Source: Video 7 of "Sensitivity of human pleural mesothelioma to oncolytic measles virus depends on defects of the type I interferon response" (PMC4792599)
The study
The authors expose human malignant pleural mesothelioma cell lines, established from patients' pleural effusions, and some healthy primary human cells to the live-attenuated Schwarz vaccine strain of measles virus, and compare how the different cells respond.

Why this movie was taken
It is one of a set of time-lapse films following individual cultures after exposure to the virus. If it is Video 7, the line is probably Meso225; if Video 8, probably Meso11. The virus carries enhanced green fluorescent protein, so green reports viral gene expression in a cell; it was added at a multiplicity of infection of 1. Single panel: green fluorescence over a grey transmitted-light image, 10x objective. The printed clock runs from 00:30 (hours:minutes) to 005:00:00 (read as days:hours:minutes), which fits one frame every 30 min over about 5 days. No scale bar.

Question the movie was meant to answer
Does the virus express its green reporter in these cells, when and in how many, and what happens to the shape, contacts and survival of green and non-green cells?

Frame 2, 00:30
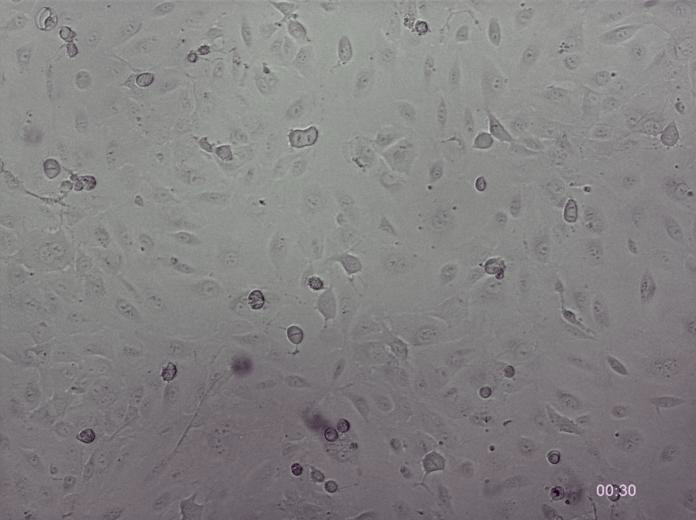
These are mesothelioma cells, tumour cells derived from the pleural lining, growing as an adherent sheet and newly exposed to a measles vaccine virus at about one infectious unit per cell. In other work, the Schwarz strain enters mainly through CD46, which is often abundant on tumour cells. Its haemagglutinin binds the receptor, its fusion protein merges viral and cell membranes, and the viral polymerase then copies the RNA genome in the cytoplasm. GFP therefore reports viral gene expression, not mere attachment. Viral glycoproteins reaching the surface can fuse an infected cell with its neighbours into a syncytium, whereas an intact type I interferon response can stop the virus early. The movie tests which outcome prevails here.

At 00:30 no cell shows GFP, as expected before viral proteins can build up, so entry cannot be judged yet. The cells form a nearly continuous layer, mostly thin and well spread with single oval nuclei and visible nucleoli; some are spindle-shaped. The culture is proliferating: several rounded cells carry a dark bar resembling a metaphase plate, and one elongated cell holds two parallel bars, probably separating chromosomes in anaphase. Small dark round cells and fragments are probably dying or detached, a baseline loss too early to blame on viral replication.

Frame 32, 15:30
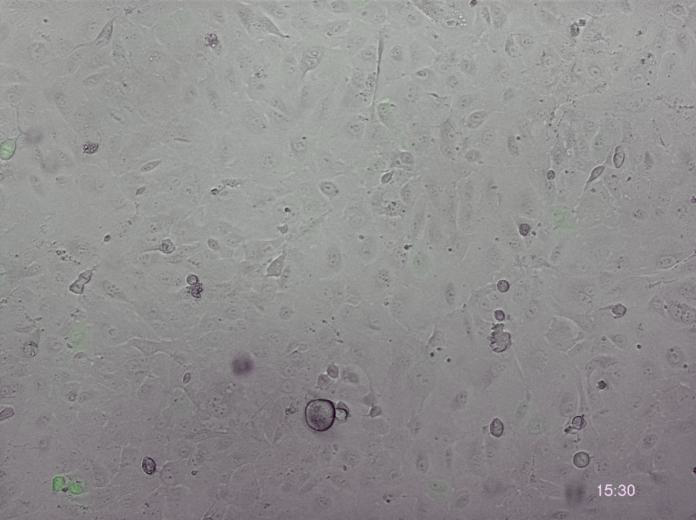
The virus has begun expressing its genes in a small minority of cells. GFP is first faintly detectable near 13:00, and by 15:30 a bright adjacent pair and a compact single cell stand out, with several spread cells barely above background. This delay probably covers entry, viral transcription and build-up of fluorescent GFP. The uneven brightness may reflect different entry times, incoming genome numbers or antiviral responses. At one infectious unit per cell, random delivery would predict about 63% infected, so most cells are either slower, below detection, uninfected or restricting the virus; this frame cannot separate these.

Early viral expression does not stop division. The bright pair is one spread GFP-positive cell at 13:30, a rounded cell with a plate-like bar at 14:30 and two adjacent GFP-positive bodies by 15:30. They are therefore almost certainly sisters that share the inherited viral products, not an early fusion. A GFP-negative cell also carries a mitotic plate at 13:00, and the sheet stays continuous without an evident syncytium. One very large GFP-negative cell has been rounded since about 10:30, becoming lobed and then round again. It is possibly a polyploid cell in prolonged mitosis or a dying cell, and nothing ties it to viral expression.

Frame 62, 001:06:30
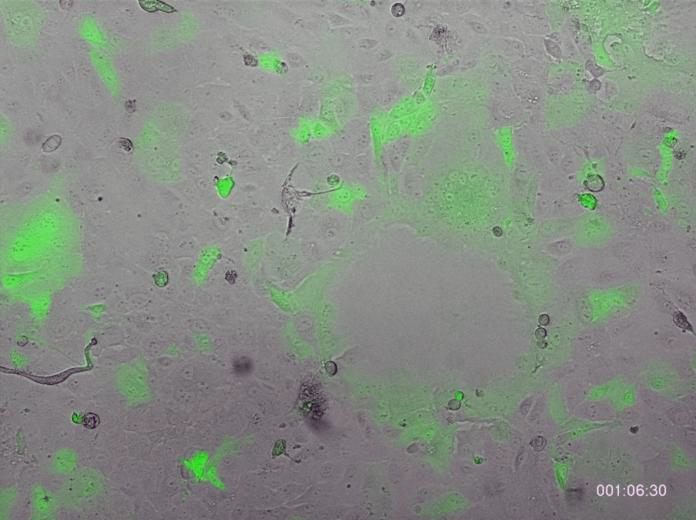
The virus has moved from isolated infected cells to spreading by cell-cell fusion. At the left edge, separate GFP-positive cells at 20:30 brighten, join by about 25:30 and form one continuous mass many cells wide by 28:00, as expected when viral fusion protein reaches the surface. GFP rises steadily to dozens of cells, through late primary expression, new infection or GFP entering fused neighbours.

Near the centre, broad, dim GFP surrounds what is probably a cluster of nuclei. Dilution of GFP through a large shared cytoplasm would explain the dimness. Beside it, a smooth, GFP-free, nucleus-free area is evident by 25:30 and enlarges. This is probably a gap opened as the syncytium retracts, although very thin cytoplasm or a vacuole is possible.

Small, bright rounded cells suggest some infected cells are rounding or dying, yet much of the sheet remains spread and GFP-negative. The giant rounded cell collapsed by 20:30 into granular remains, which favours death over completed mitosis; a viral cause is unproven.

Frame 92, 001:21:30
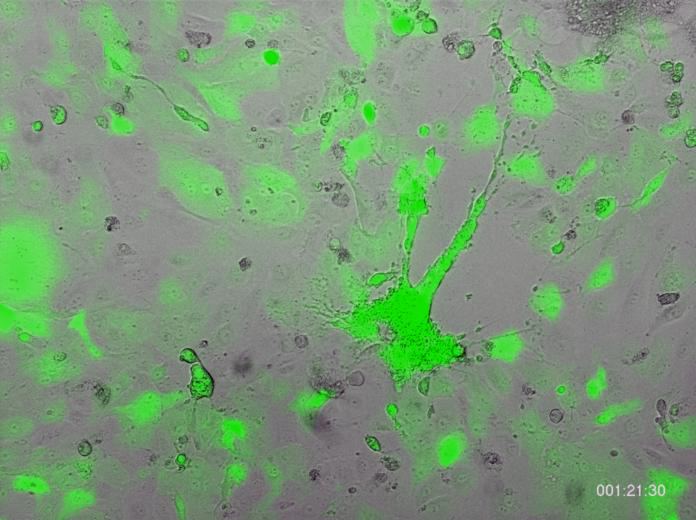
Two syncytia spread, fuse onward and then fail abruptly, and the upper-right one dies. From 31:00 the central syncytium's GFP-positive cytoplasm brightens, takes in more of the neighbouring area and grows inward over the GFP-free region. It closes that region completely by 42:00, as expected when spreading cytoplasm reseals a hole.

At 42:30 the upper-right syncytium contracts into dense, stringy cytoplasm. By 45:00 it is dark, granular remains with little GFP. Membrane rupture about 2.5 h after contraction explains this best.

The central syncytium reopens a small gap at 43:00, tears away from its upper side by 43:30, and by 45:30 is a compact, ragged mass anchored by long strands beside bare substrate. The two areas looked nearly continuous at 40:00, so contraction in one may have added tension to the other. Actomyosin tension probably overcame weakening adhesions, perhaps as the overloaded cytoplasm began to die. Much of the sudden brightness is probably existing GFP packed into a smaller, thicker body. The left syncytium stays spread. Elsewhere GFP-positive cells multiply, some now small and rounded, while GFP-negative cells persist between them.

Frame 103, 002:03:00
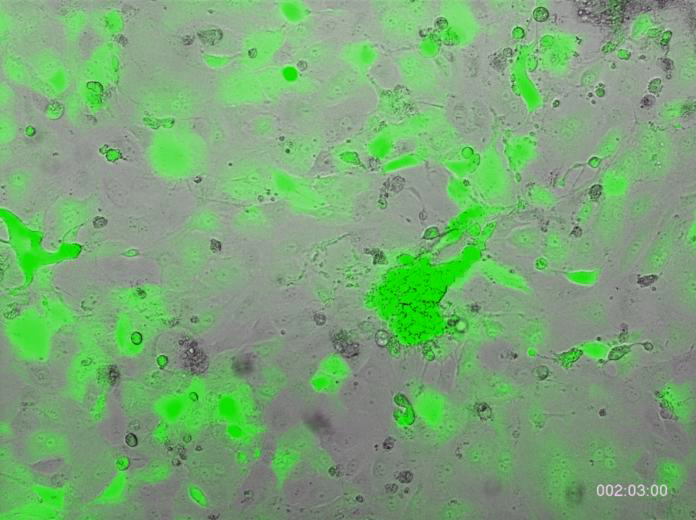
Syncytial collapse now recurs in a third place, supporting it as a common fate. The left syncytium, still a smooth, bright dome at 49:00, contracts by 50:00 into a dense body that pulls out into arms by 51:00. Failure within an hour after many hours of growth suggests its adhesions give way together under tension. A large GFP-positive area in the upper left has also rounded into a dome, perhaps heading the same way.

The central syncytium tightens into a pitted, knobbly mass by about 48:00, its strands shortening, and then changes little. Its retained GFP suggests its membrane has not fully ruptured. By contrast, a bilobed GFP-positive cell in the lower left becomes granular and loses its signal by 51:00, as expected when a dying cell leaks its cytosol.

Neighbouring cells, some GFP-positive, move into the bare substrate. One reaches the flank of the central mass by 49:00 and is no longer distinct by 51:00. It has either slipped against or beneath the mass or fused with it, and these frames cannot tell which.

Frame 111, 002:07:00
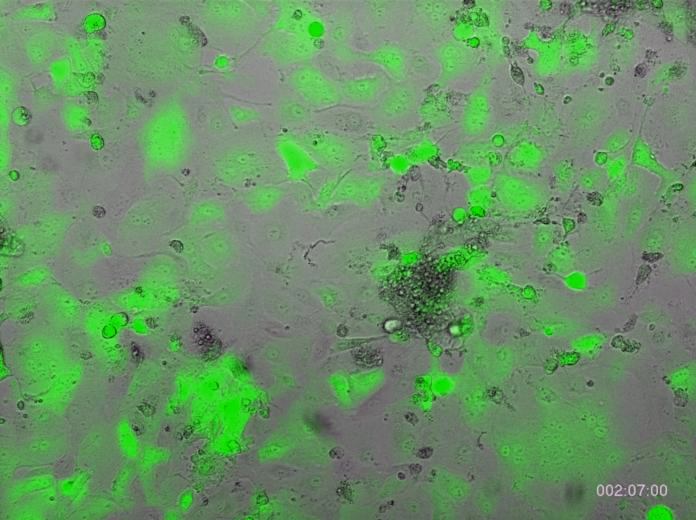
The central syncytium has now died outright. It stays packed with GFP until 52:30, then loses nearly all of it by 53:00, leaving dark, bubbly remains that keep roughly the same outline. Membrane rupture and leakage of cytosol explain this best: GFP is too stable to vanish within 30 min if expression merely stopped, and neighbouring cells keep theirs, which argues against bleaching. A flat GFP-positive cell on its right flank and small bright patches around it keep their signal. They were therefore probably not fused with it, or at least had separate membranes.

The left syncytium shows the same sequence, still bright at 52:00 but a granular, GFP-poor remnant by 52:30. Contraction therefore precedes lysis, but the delay varies, from about 2.5 h there to about 9 h in the centre. Shared cytoplasm probably makes all the nuclei in a syncytium share one fate.

Meanwhile GFP-positive cells in the lower left merge into a bright, ragged patch, probably a new syncytium already contracting. The upper-left dome remains intact, and flat GFP-negative cells persist.

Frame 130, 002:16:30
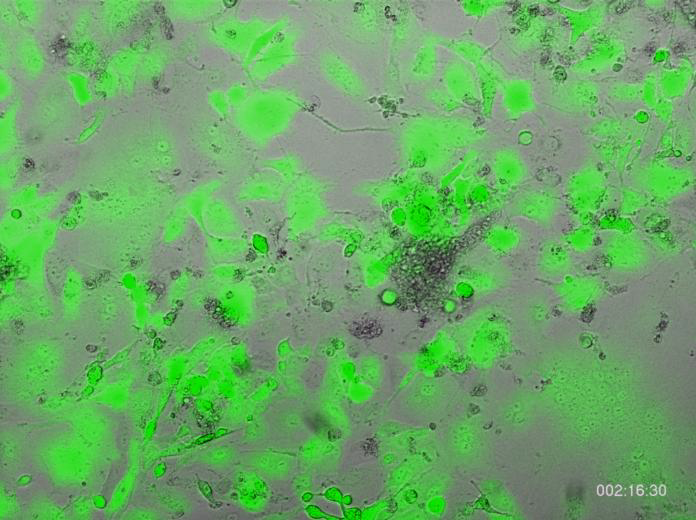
The virus now expresses its genes in most surviving cells, so the GFP-negative cells seen earlier reflected, at least in part, slow or later infection rather than lasting resistance. Between 55:00 and 64:30, GFP brightens in many spread cells while the sheet thins. Bare substrate widens in the upper centre, crossed from about 61:30 by a long thin strand, probably a retraction fibre.

The dead central syncytium stays dark, confirming lysis, but GFP-positive cells crowd its upper edge from about 60:00 and form a continuous, lumpy cluster by 64:30. They may be fusing, although close packing would look similar.

The upper-left dome re-spreads instead of collapsing. Between 60:00 and 61:00 its thick, bright body flattens into broad, dim cytoplasm with at least two nuclei, and by 64:30 it lies within a wider GFP-positive expanse. Doming therefore does not commit an infected cell body to death. The lower-left patch breaks into rounded and spindle-shaped GFP-positive cells amid debris, suggesting that part was overlapping cells rather than one syncytium. A broad, thin GFP-positive area in the lower right stays spread, so collapse is not synchronous.

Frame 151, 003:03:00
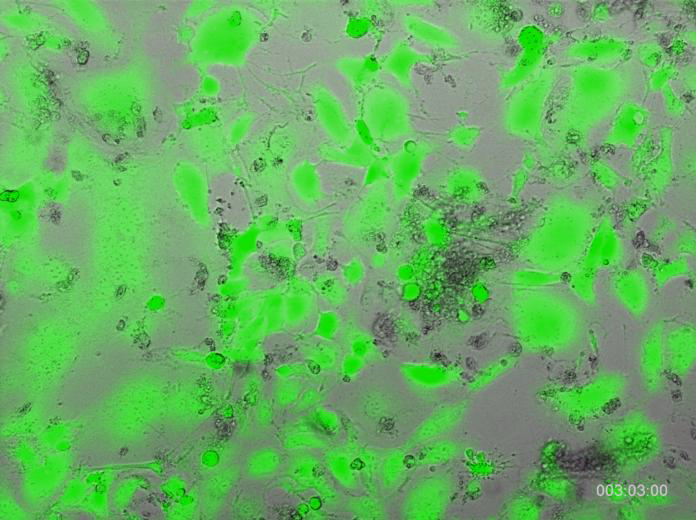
The lower-right GFP-positive area has run the whole course from syncytium to lysis. It is still broad and thin at 67:30, with many nuclei, and by 68:00 it has retracted into a dense mass. Retraction as a unit within 30 min supports one shared cytoplasm. By 68:30 to 70:00 its edges are smooth, concave arcs between anchored arms, the shape expected of a contractile body under tension. It turns knobbly by 73:00, probably by membrane blebbing as the cortex fails, and by 74:00 its core is dark, granular remains with GFP left mainly at its sides. Lysis thus follows collapse by about 6 h, between the delays of the left and central syncytia.

Infected cells outside it remain adherent and motile: several GFP-positive cells, one trailing long thin processes, enter the vacated substrate from about 69:00. Viral expression alone therefore does not promptly kill or immobilise a cell. On the left, a broad, dim GFP-positive expanse, probably another syncytium, stays spread, while clear GFP-negative cells are now hard to find.

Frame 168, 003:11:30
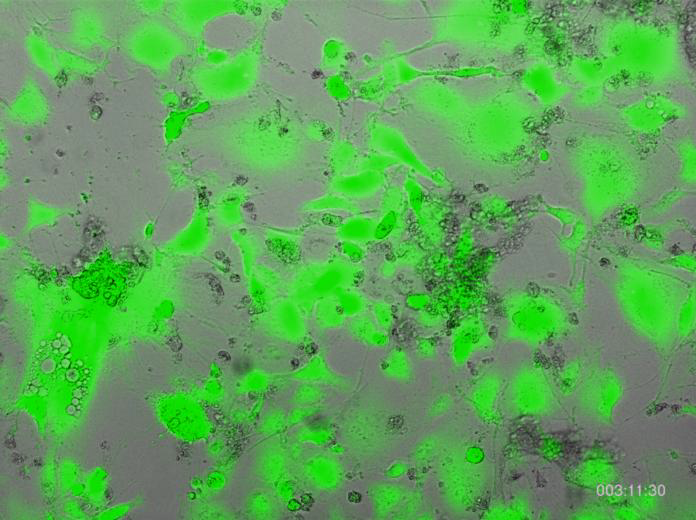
The broad left-hand syncytium now collapses, again abruptly after many hours spread. Its thin, dim cytoplasm persists until 80:30; at 81:00 its upper part has drawn into a dense, knobbly body, which moves down over the next hours and leaves bare substrate above it. A smaller, flat, multinucleate area beside it shrinks into a bright, ragged oval between 83:00 and 83:30. Existing GFP concentrated by contraction probably explains much of this brightening.

The lower edge of the expanse shows a different response. It pulls back from a gap at 78:30 to 79:00, still bridged by strands. Round, GFP-free compartments line the gap from 79:30, and the gap closes into a cluster of them by 81:00. Medium trapped as cytoplasm sealed around the strands probably explains them best, although swollen endosomes are possible; retained GFP argues against lysis so far. This vacuolated part is continuous with the collapsing mass by 82:30.

GFP also increases within the dead central remains, where a pointed GFP-positive cell arrives from the right by 79:00. Living cells moving in explain this better than recovery. Other infected cells continue changing shape and position, so infection still permits motility.

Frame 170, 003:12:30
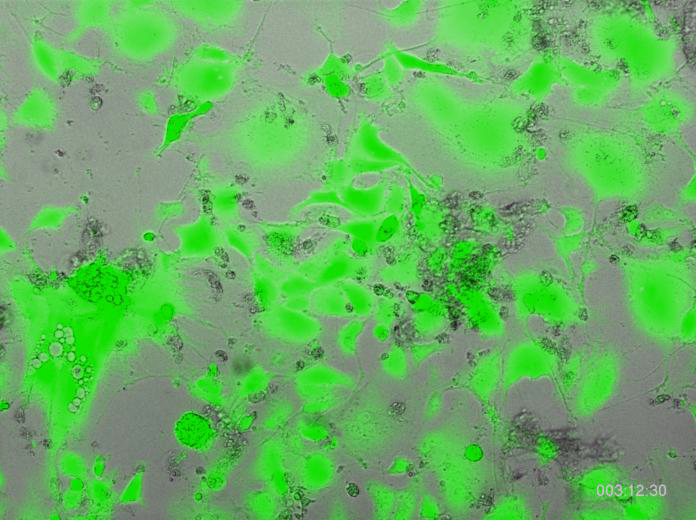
Over this hour the two collapsing syncytia diverge in shape, but neither lyses. The ragged oval in the lower left pulls in its edges, is briefly angular at 84:00 as if still held at a few anchor points, and by 84:30 is a compact, knobbly sphere. This fits contraction after the last adhesions release, with a blebbing cortex. Its strong GFP suggests that its membrane is still largely sealed.

The vacuolated syncytium instead stays stretched into a tapering body, still anchored at its lower end. Its GFP-free compartments persist with little change, so they are stable rather than rapidly closing gaps, which favours vacuoles over folds.

At the lower edge of the dead central remains, a GFP-positive cell broadens and then elongates into the debris, supporting inward movement of living cells over recovery. Just below, a rounded GFP-positive cell develops a concave edge between two anchored corners, showing that infected cells can still grip the substrate and generate tension.

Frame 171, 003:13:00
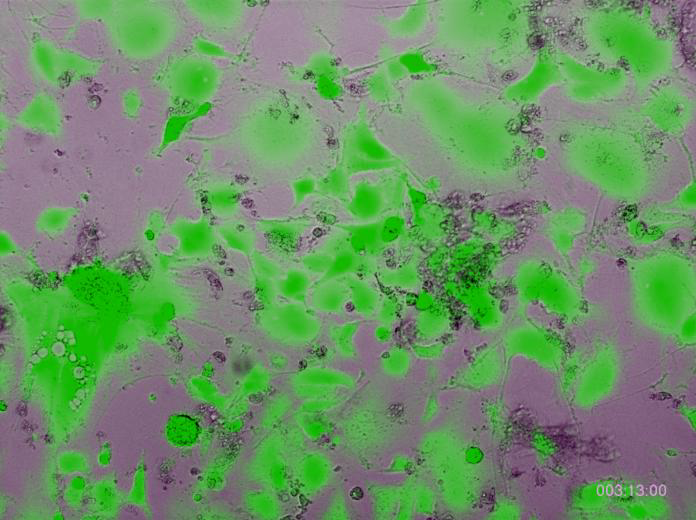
No further syncytium collapses or lyses in this half hour; the main activity is shape change and movement by infected cells that are still alive. The whole image shifts in tint and dims at once, so the slightly weaker GFP everywhere is not a fall in viral expression.

The cell that held a concave edge between two anchored corners now draws its body upward into a bean shape, leaving thin retraction fibres on both sides. Its rear adhesions are probably yielding to actomyosin tension, as in a migrating cell, although early rounding before death is possible. In the upper centre, a long GFP-positive spindle shortens into a compact body, and an arched process among the crowded cells withdraws, leaving separate bodies. These cells were therefore not one fused mass there.

The detached sphere rounds up slightly more and drifts a little, still retaining GFP, while the vacuolated syncytium stays anchored with its compartments largely unchanged. Both remain intact.

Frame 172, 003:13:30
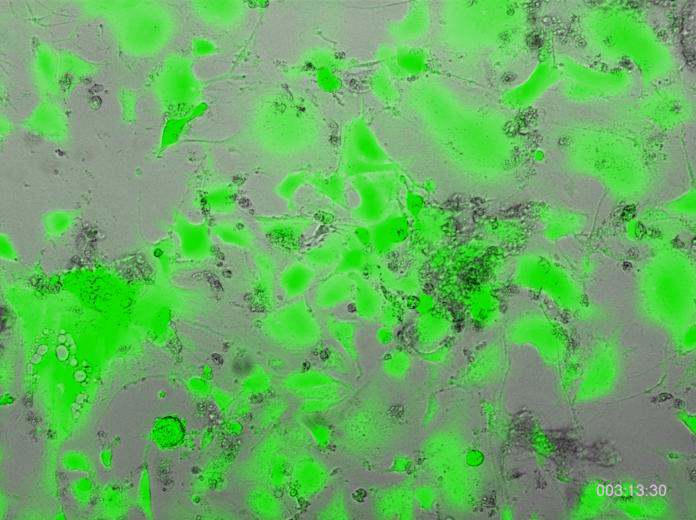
The surviving infected cells keep remodelling on the substrate, and no further syncytium collapses or lyses. GFP brightens across the whole field as the image tint returns to grey, which confirms that the previous dimming was an imaging effect and not a fall in viral expression.

The bean-shaped cell does not round up. It arches over its concave edge with its retraction fibres still in place, which favours a living, tensioned cell over early death. Its neighbour to the lower right sharpens into a point where it meets a thin fibre, probably pulling against a remaining adhesion. Among the crowded central cells, one bends into a crescent and a smaller one spreads into an arch. Contacts between them change, but fusion cannot be told from overlap.

The detached sphere drifts further and stays full of GFP, as expected of a loose body with a largely sealed membrane. The vacuolated syncytium remains anchored, its compartments only slightly distorted.

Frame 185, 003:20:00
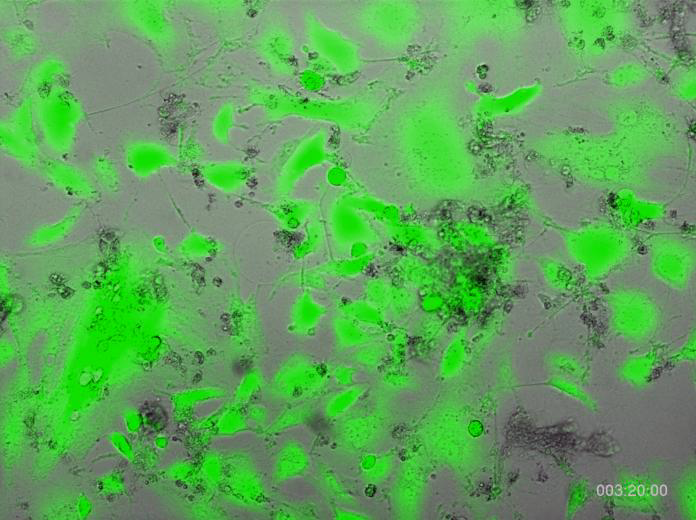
The two collapsed syncytia now reach opposite outcomes. The detached sphere stays full of GFP until 89:00, with infected cells pressed against it from about 88:00, and is dark, granular remains by 89:30. Membrane rupture fits this loss within 30 min, about 6 h after the contraction at 83:30. Nearby cells keep their signal, including those that touched it, so they had not all fused with it.

The vacuolated syncytium instead seems to relax: by 89:00 broad, dim GFP flanks its bright core, and only a few compartments remain by 92:00. Partial re-spreading with vacuole loss is likely, though thin neighbouring cells could contribute to the flanks. Collapse is therefore not always followed promptly by lysis, and its vacuoles are less stable than I suggested.

Single infected cells remain vigorous. The bean-shaped cell crosses the debris-laden strands and settles as a broad, rounded cell, which confirms migration over early death. Its upper neighbour becomes a triangle still tethered to the debris by a long process. A GFP-positive cell leaves the lower-right remains as a trailing spindle, so GFP there marked a living visitor.

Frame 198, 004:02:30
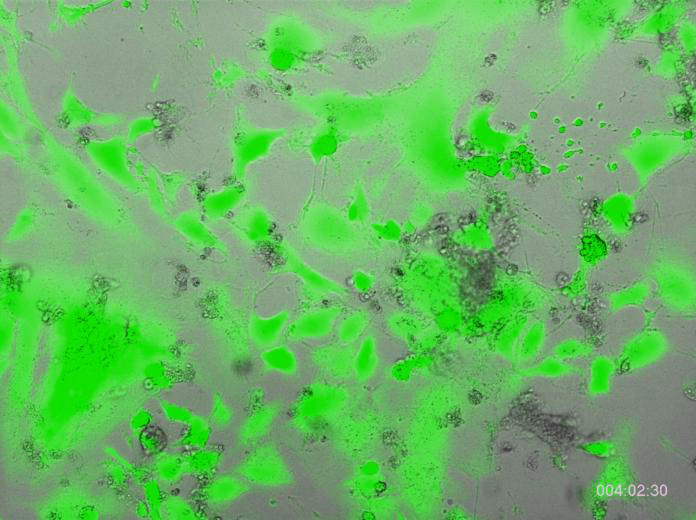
A broad, thin, probably multinucleate GFP-positive expanse in the upper right fails by fragmentation. Still spread at 94:00, it is one dense, knobbly body by 94:30. By 95:00 that body has recoiled against the older debris, leaving GFP-filled droplets across its former area. Contraction thus comes first; the droplets were probably torn from anchored cytoplasm as the body recoiled, though apoptotic blebbing could contribute. Droplets still GFP-positive at 98:30 must have largely resealed membranes. The main body loosens into clumps but has not lysed.

An apparently single cell follows a similar course: the tethered triangle, intact at 95:30, is a small blebbed ball by 96:00, with beads later marking the line of its lost process. This looks apoptotic, though no marker confirms it. Infected single cells can therefore die abruptly after hours of apparent vigour, without conspicuous fusion.

Meanwhile the vacuolated syncytium broadens and loses its visible compartments, supporting re-spreading. The upper-central expanse extends upward and now appears continuous with the elongated cell on its left, probably by fusion, though overlap is possible.

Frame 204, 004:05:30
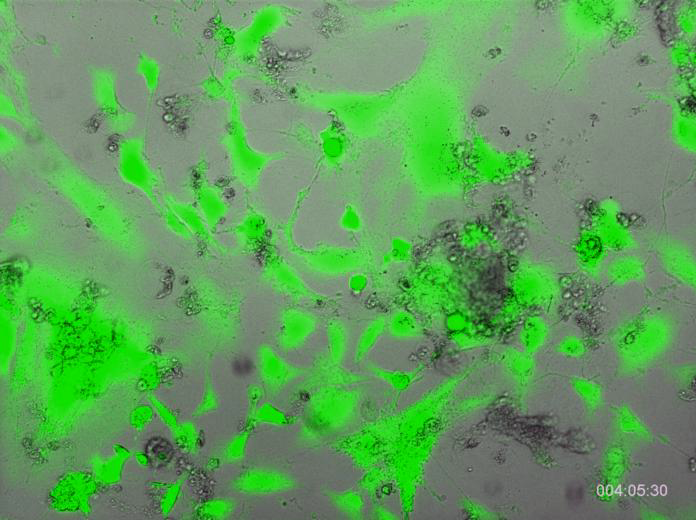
Another broad, thin GFP-positive area, in the lower centre, now collapses as one body, which supports a shared cytoplasm. Still spread at 101:00, by 101:30 it is a dense, ragged star with several anchored arms and bare substrate around it. Contractile tension probably overcame most of its adhesions within 30 min, concentrating existing GFP.

The syncytium that fragmented in the upper right continues to fail. Its droplets lose GFP progressively until few remain by 100:30, so their resealing was at best temporary, though some may have floated away. Its main body becomes darker and more granular, probably through lysis, with a GFP-positive cell still among the remains.

Fusion is not inevitable on contact: two bright cells below the centre press together around 99:30, then separate as distinct cells. Nearby, a broad cell withdraws into a crescent, leaving fine fibres. On the left, the re-spread syncytium develops a wider network of dark folds or granules, possibly early failure, but keeps its GFP.

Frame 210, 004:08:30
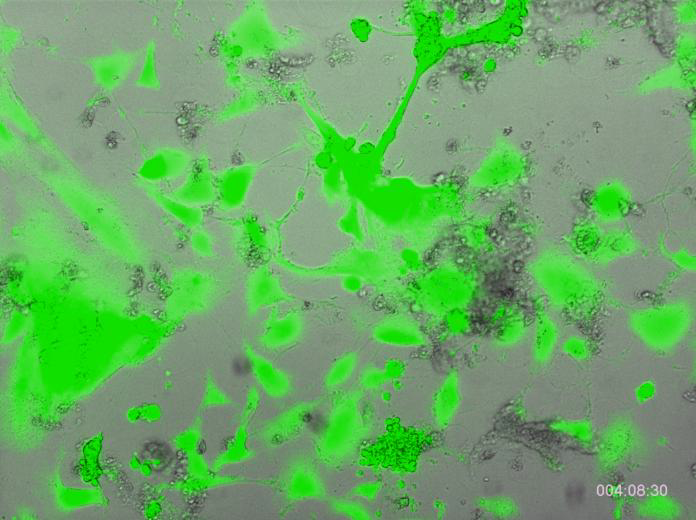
The large upper-central syncytium now collapses, and contraction appears to travel through it instead of striking everywhere at once. It is spread at 102:30. By 103:00 its upper part is a dense, knobbly mass while the lower part remains flat, and by 103:30 the lower part has thickened too. Between 104:00 and 104:30 the body is drawn into a branched, narrowing cable between remaining attachments, as expected of cytoplasm under tension. The linked response supports one shared cytoplasm. Strong GFP indicates no general lysis yet.

The lower-central star loses its arms by 102:00, leaving beads along their tracks, and rounds into a blebbed clump that keeps its GFP. On the left, the re-spread syncytium's dark network mostly fades by 104:30 as its body becomes brighter and sharper-edged. Renewed contraction is possible, but the network did not herald prompt lysis, as I had suggested.

Beside the central remains, two touching GFP-positive cells become one smooth oval by 102:30, probably by fusion, though overlap is possible.

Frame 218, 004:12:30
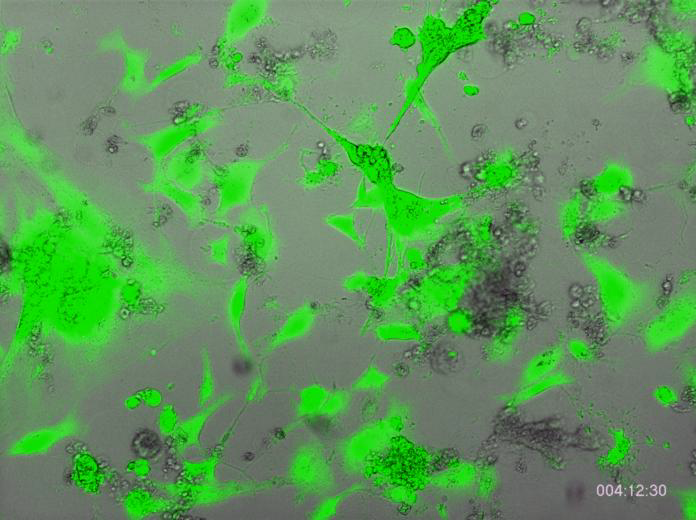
The upper-central syncytium is stretched almost to breaking, but a thin bridge probably holds. Its cable thins and beads by 106:00, and by 106:30 the neck has drained into two tapered bodies and a bead of cytoplasm, as expected when opposing contractile pulls squeeze a narrow neck. A fine, faint thread still runs from the upper tip at 106:30 to 108:00. The tip stays straight and pointed at the lower body instead of recoiling, which supports a bridge under tension over complete separation. Both parts keep strong GFP, so neither is leaking freely. The lower part is still anchored, with smooth concave edges, while its upper end becomes knobbly. Below it, a long taut process loses its left attachment between 106:30 and 107:00 and recoils into a short, curled lump, direct evidence that it was under tension.

The left syncytium withdraws its pointed arm by about 106:00 and its bright core rounds up, supporting renewed contraction. Dim GFP around it could be thin cytoplasm or out-of-focus light from a thicker core. Its dark network spreads again without lysis.

In the lower right, a spread, apparently single cell shrinks to a ragged star between 107:00 and 108:00, probably dying, while other infected cells still elongate and migrate.

